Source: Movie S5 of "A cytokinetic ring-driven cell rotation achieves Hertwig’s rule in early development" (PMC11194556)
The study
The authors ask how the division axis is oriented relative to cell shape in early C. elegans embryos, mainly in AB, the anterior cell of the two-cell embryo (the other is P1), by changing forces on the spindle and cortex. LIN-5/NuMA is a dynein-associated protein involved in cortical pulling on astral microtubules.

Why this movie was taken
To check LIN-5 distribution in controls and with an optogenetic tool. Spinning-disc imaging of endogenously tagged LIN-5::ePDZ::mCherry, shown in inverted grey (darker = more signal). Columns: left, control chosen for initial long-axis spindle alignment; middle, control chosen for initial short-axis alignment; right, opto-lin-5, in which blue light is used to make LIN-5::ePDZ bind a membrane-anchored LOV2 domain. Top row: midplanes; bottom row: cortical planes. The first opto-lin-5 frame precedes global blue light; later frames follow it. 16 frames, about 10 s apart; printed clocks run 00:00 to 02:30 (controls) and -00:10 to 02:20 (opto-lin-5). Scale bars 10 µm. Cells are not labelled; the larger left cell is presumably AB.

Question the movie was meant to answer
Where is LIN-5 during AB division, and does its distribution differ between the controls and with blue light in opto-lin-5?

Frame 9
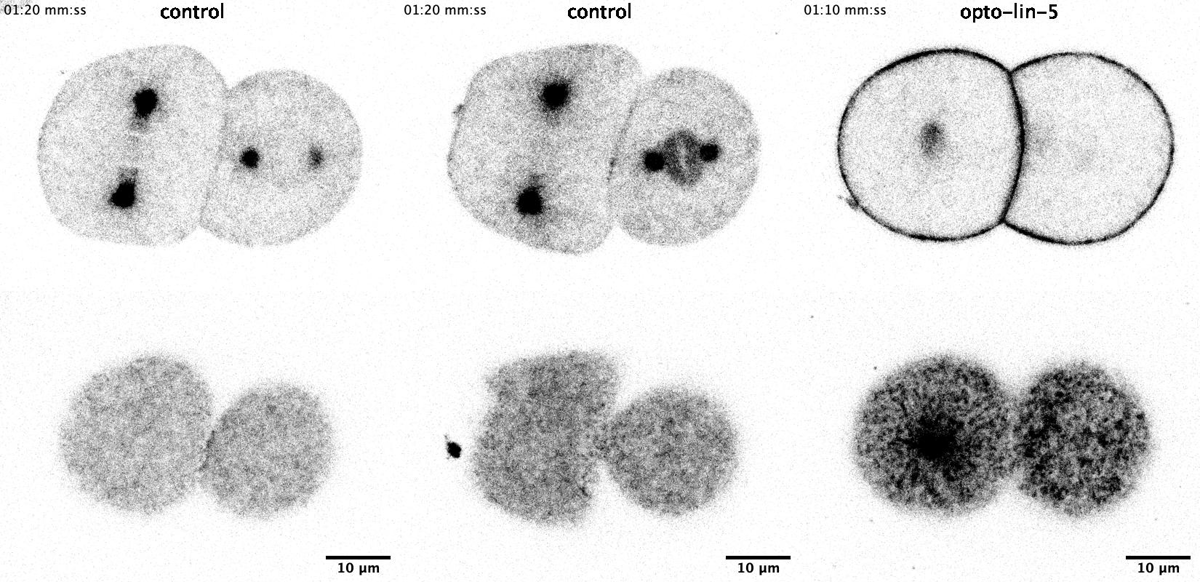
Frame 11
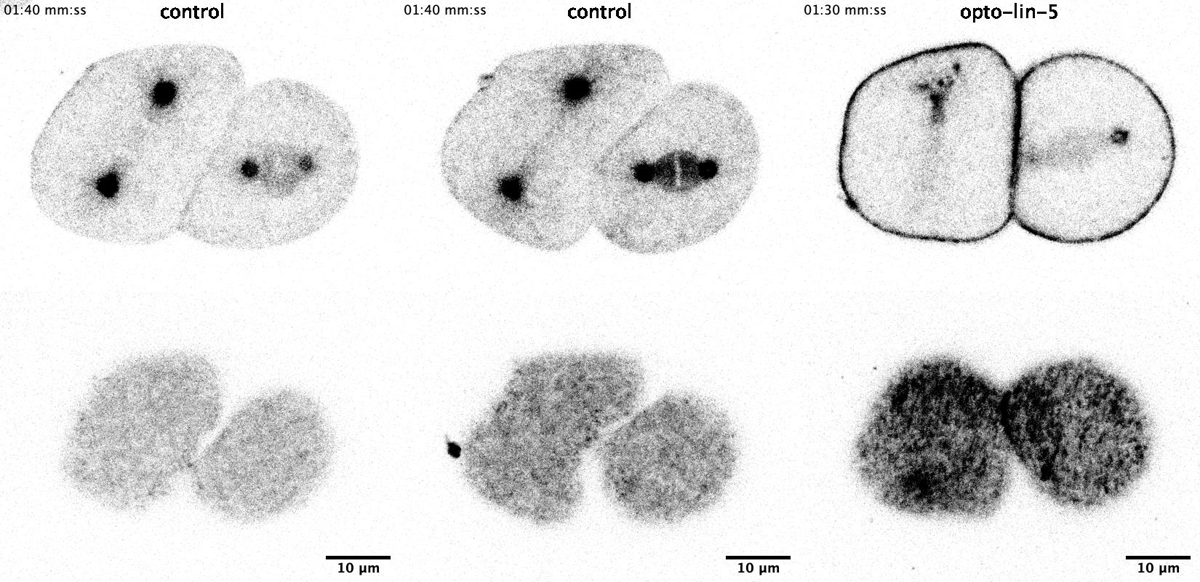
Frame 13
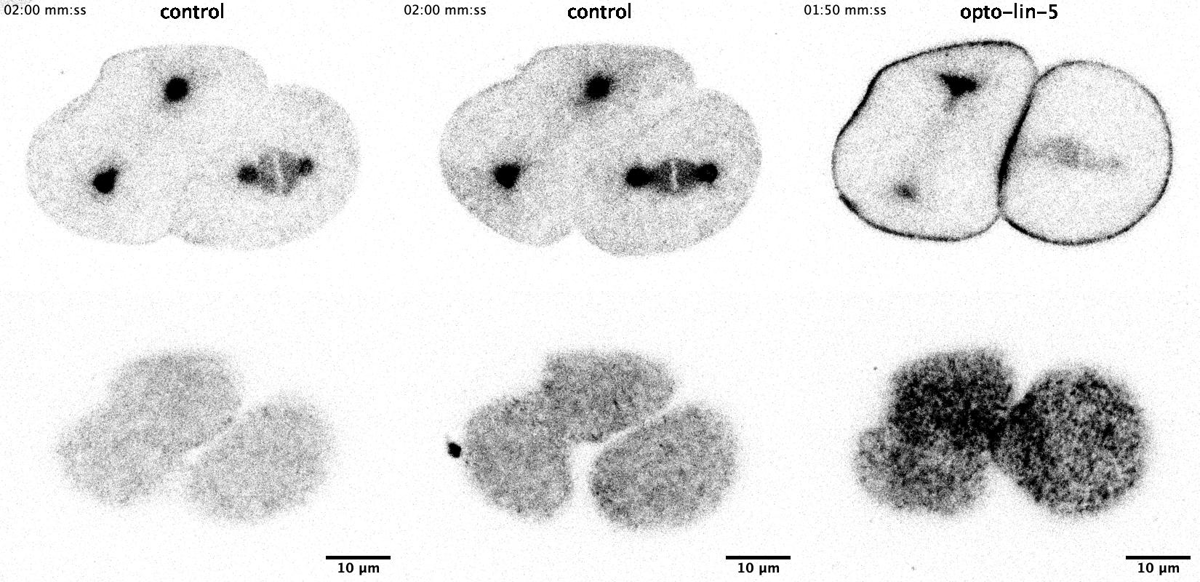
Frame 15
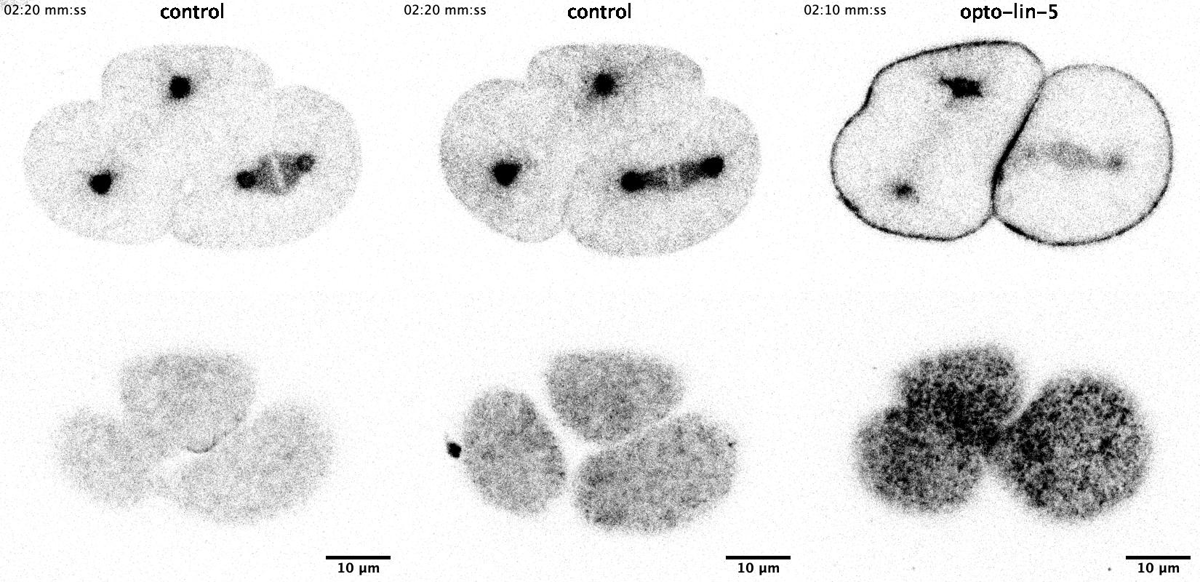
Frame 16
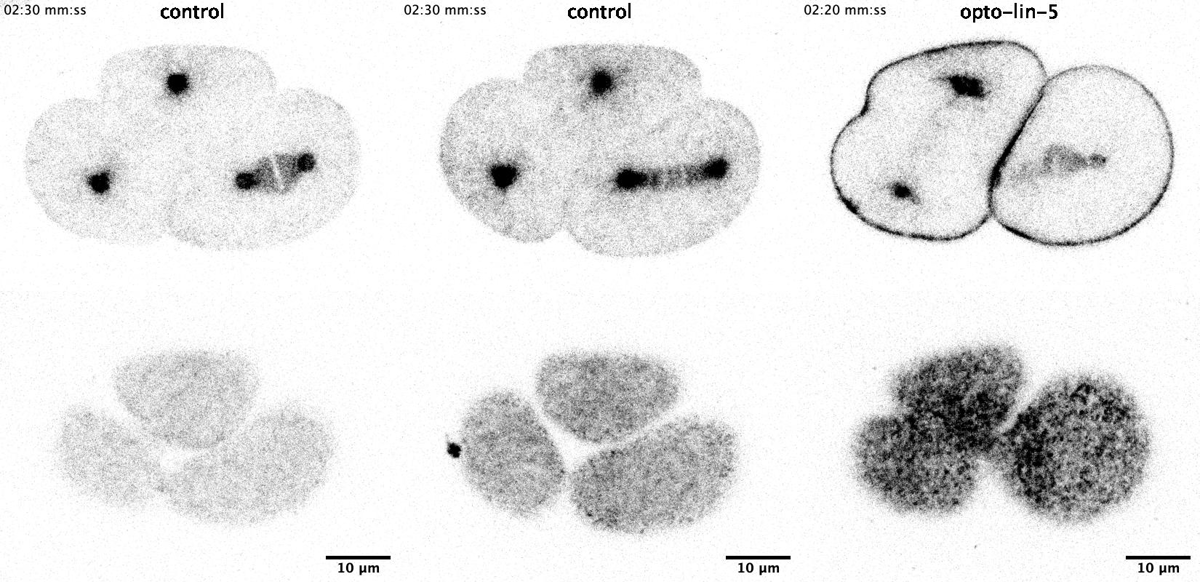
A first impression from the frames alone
One AB pole breaks into puncta and then forms a broad plate while its partner stays small. Seen: at opto clock 01:30 the pole is a branched cluster of puncta. By 01:40-01:50 it is a wedge, and it then stays broad and roughly parallel to the overlying cortex. The opposite pole appears later and is more compact, and control poles stay round through furrowing. Established: cortical pulling helps disperse pericentriolar material late in mitosis. Inference: excess pulling may tear the pole early and unequally, for example because one centrosome is closer to the cortex or structurally different. Tilt could contribute.

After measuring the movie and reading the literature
Late spindle poles flatten under extra cortical pulling
In three of three worm embryos with extra LIN-5 at the membrane whose AB spindle turned to the long axis, at least one spindle pole became plate-like late in division, which fits the known stretching of centrosomes by pulling forces; a lasting difference between the two poles was seen in only one embryo and may come from viewing one thin slice.

Spindle poles in the AB cell are compact early in mitosis and loosen as the cell leaves it. The finding claimed that, with light-recruited cortical LIN-5, one pole broke into puncta and became a plate while its partner stayed small. The deciding tests, a scaffold or centriole marker and full volumes of this embryo, are not available, so cause is untested.

The plate is seen. In frames 13-16 the upper opto pole measures 6.0-6.7 by 3.3-3.8 µm (aspect ratio 1.6-2.0), while four control poles in two embryos stay at 1.03-1.37, although a lower threshold raises controls to about 1.6. Branched puncta appear in one frame, 11.

The sequence and asymmetry are weaker. The midplane is one slice 10 µm above the cortex, and the spindle rotates through it. The upper pole's signal jumps from 89k to 155k between frames 11 and 12, then holds, so frame 11 shows a pole entering the slice, not clear break and repair. The lower pole's signal climbs from 20k to 71k and is still rising, so its small size may be a partial view. It is nevertheless still smaller at the end (6.3 against 16.1 µm2), so inequality in this embryo is not excluded.

Other embryos help. Counting S5, plates occur in three of three opto-lin-5 embryos that reached alignment, and in S6 and S9 both poles are affected: last-frame widths 5.2 and 4.6, 5.1 and 4.6 µm; width-to-thickness ratios 4.1 and 3.1, 3.7 and 2.9. Control S4 gives 1.8 and 1.6, lin-5(RNAi) S3 1.6 and 2.2.

Several results go against a simple story. The 25C control S7 overlaps (1.8-3.4). S9 opto poles fall to 1.9-2.4 one frame earlier. Plate widths overlap S4. An nmy-2(ts) embryo without recruited LIN-5 also forms a plate. The S6 near pole widens along DV from 3.2 to 5.1 µm, but started at 4.0. Blur along z inflates all these projections.

I infer that recruited LIN-5 probably strengthens known late stretching of centrosomes; the data do not prove it, and nothing identifies mother or daughter centrioles. The source prints these shapes in Figs. S3C and 2C without describing them. Force-driven rupture into packets in ABp is published (PMC6684319), as are spreading in the zygote (PMC5829501) and anaphase weakening (PMC7147112). What remains new is this condition and cell only.

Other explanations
1. Ordinary late flattening, no stronger than in other embryos with long spindles. About 15%. For: nmy-2(ts) plate and S7 overlap. Against: 4 of 4 control poles in S5 stay near round at the half-maximum; S4 ratios are lower.
2. Genuine one-sided rupture from unequal pull or mother/daughter difference. About 10%. For: lower S5 pole still smaller at the last frame. In S6 and S9 the upper pole is also slightly wider at the last frame (5.2 vs 4.6; 5.1 vs 4.6 µm). Against: S5 lower pole's signal is still rising; 0 of 2 other opto embryos show a marked difference; the slightly wider pole there is the one that began on the left, brighter side of the projection, while in S5 it is the one away from the cortical plane. Centriole age is untested.
3. Optics only: a round pole cut obliquely. About 5%. For: signal nearly doubles from frame 11 to 12. Against: shape is stable at flat signal in frames 13-16; projected volumes also show plates.
4. LIN-5 on astral microtubule bundles rather than deformed pole material. About 5% alone. Tubulin showing the same shape does not separate them.
'Breaks, then re-forms' is not supported as a time course: puncta are seen in 1 of 6 frames, as the pole enters the slice. They could be real packets at its edge.

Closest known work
Nearest, opened as keyword passages: PMC6684319 (Magescas 2019). In ABp, outer PCM including SPD-5 ruptures into microtubule-associated packets; lost in gpr-1/2(RNAi), slightly earlier in csnk-1(RNAi) (5.4 vs 5.9 min). Same: force-dependent packets in an early AB-lineage cell. Differs: four-cell stage, scaffold marker, no recruited LIN-5. Left as new: plate-like poles in AB itself under light-recruited LIN-5, in 3 of 3 aligned embryos.
Also opened in passages: PMC5829501 (Enos 2017), pulling expands and fragments PCM, posterior zygote PCM spreads along the short axis, gpr-1/2(RNAi) removes the dramatic expansion; differs: zygote. PMC7147112 (Mittasch 2020), PCM weakens at anaphase, csnk-1(RNAi) does not deform it in metaphase; differs: flow and RNAi. PMC6214656 (Fielmich 2018), the opto-LIN-5 tool and extreme pulling; passages read do not describe pole flattening in AB.
Abstract only: PMC13643532, centrosome flattening in the zygote and tag effects.

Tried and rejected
Difference-of-Gaussians punctum counting: rejected, saturated control poles also give many peaks and the window included cortex; it did not separate opto from control. Component count and solidity used instead. Cortical-plane area after frame 10: merges with bright cortex. First two-pole measurement in S6: picked up membrane signal; replaced by pole-centred profiles. Whole-cell thresholding of opto: swamped by cortex. The nmy-2(ts) plate was boxed and seen but not profiled along its tilted axis.

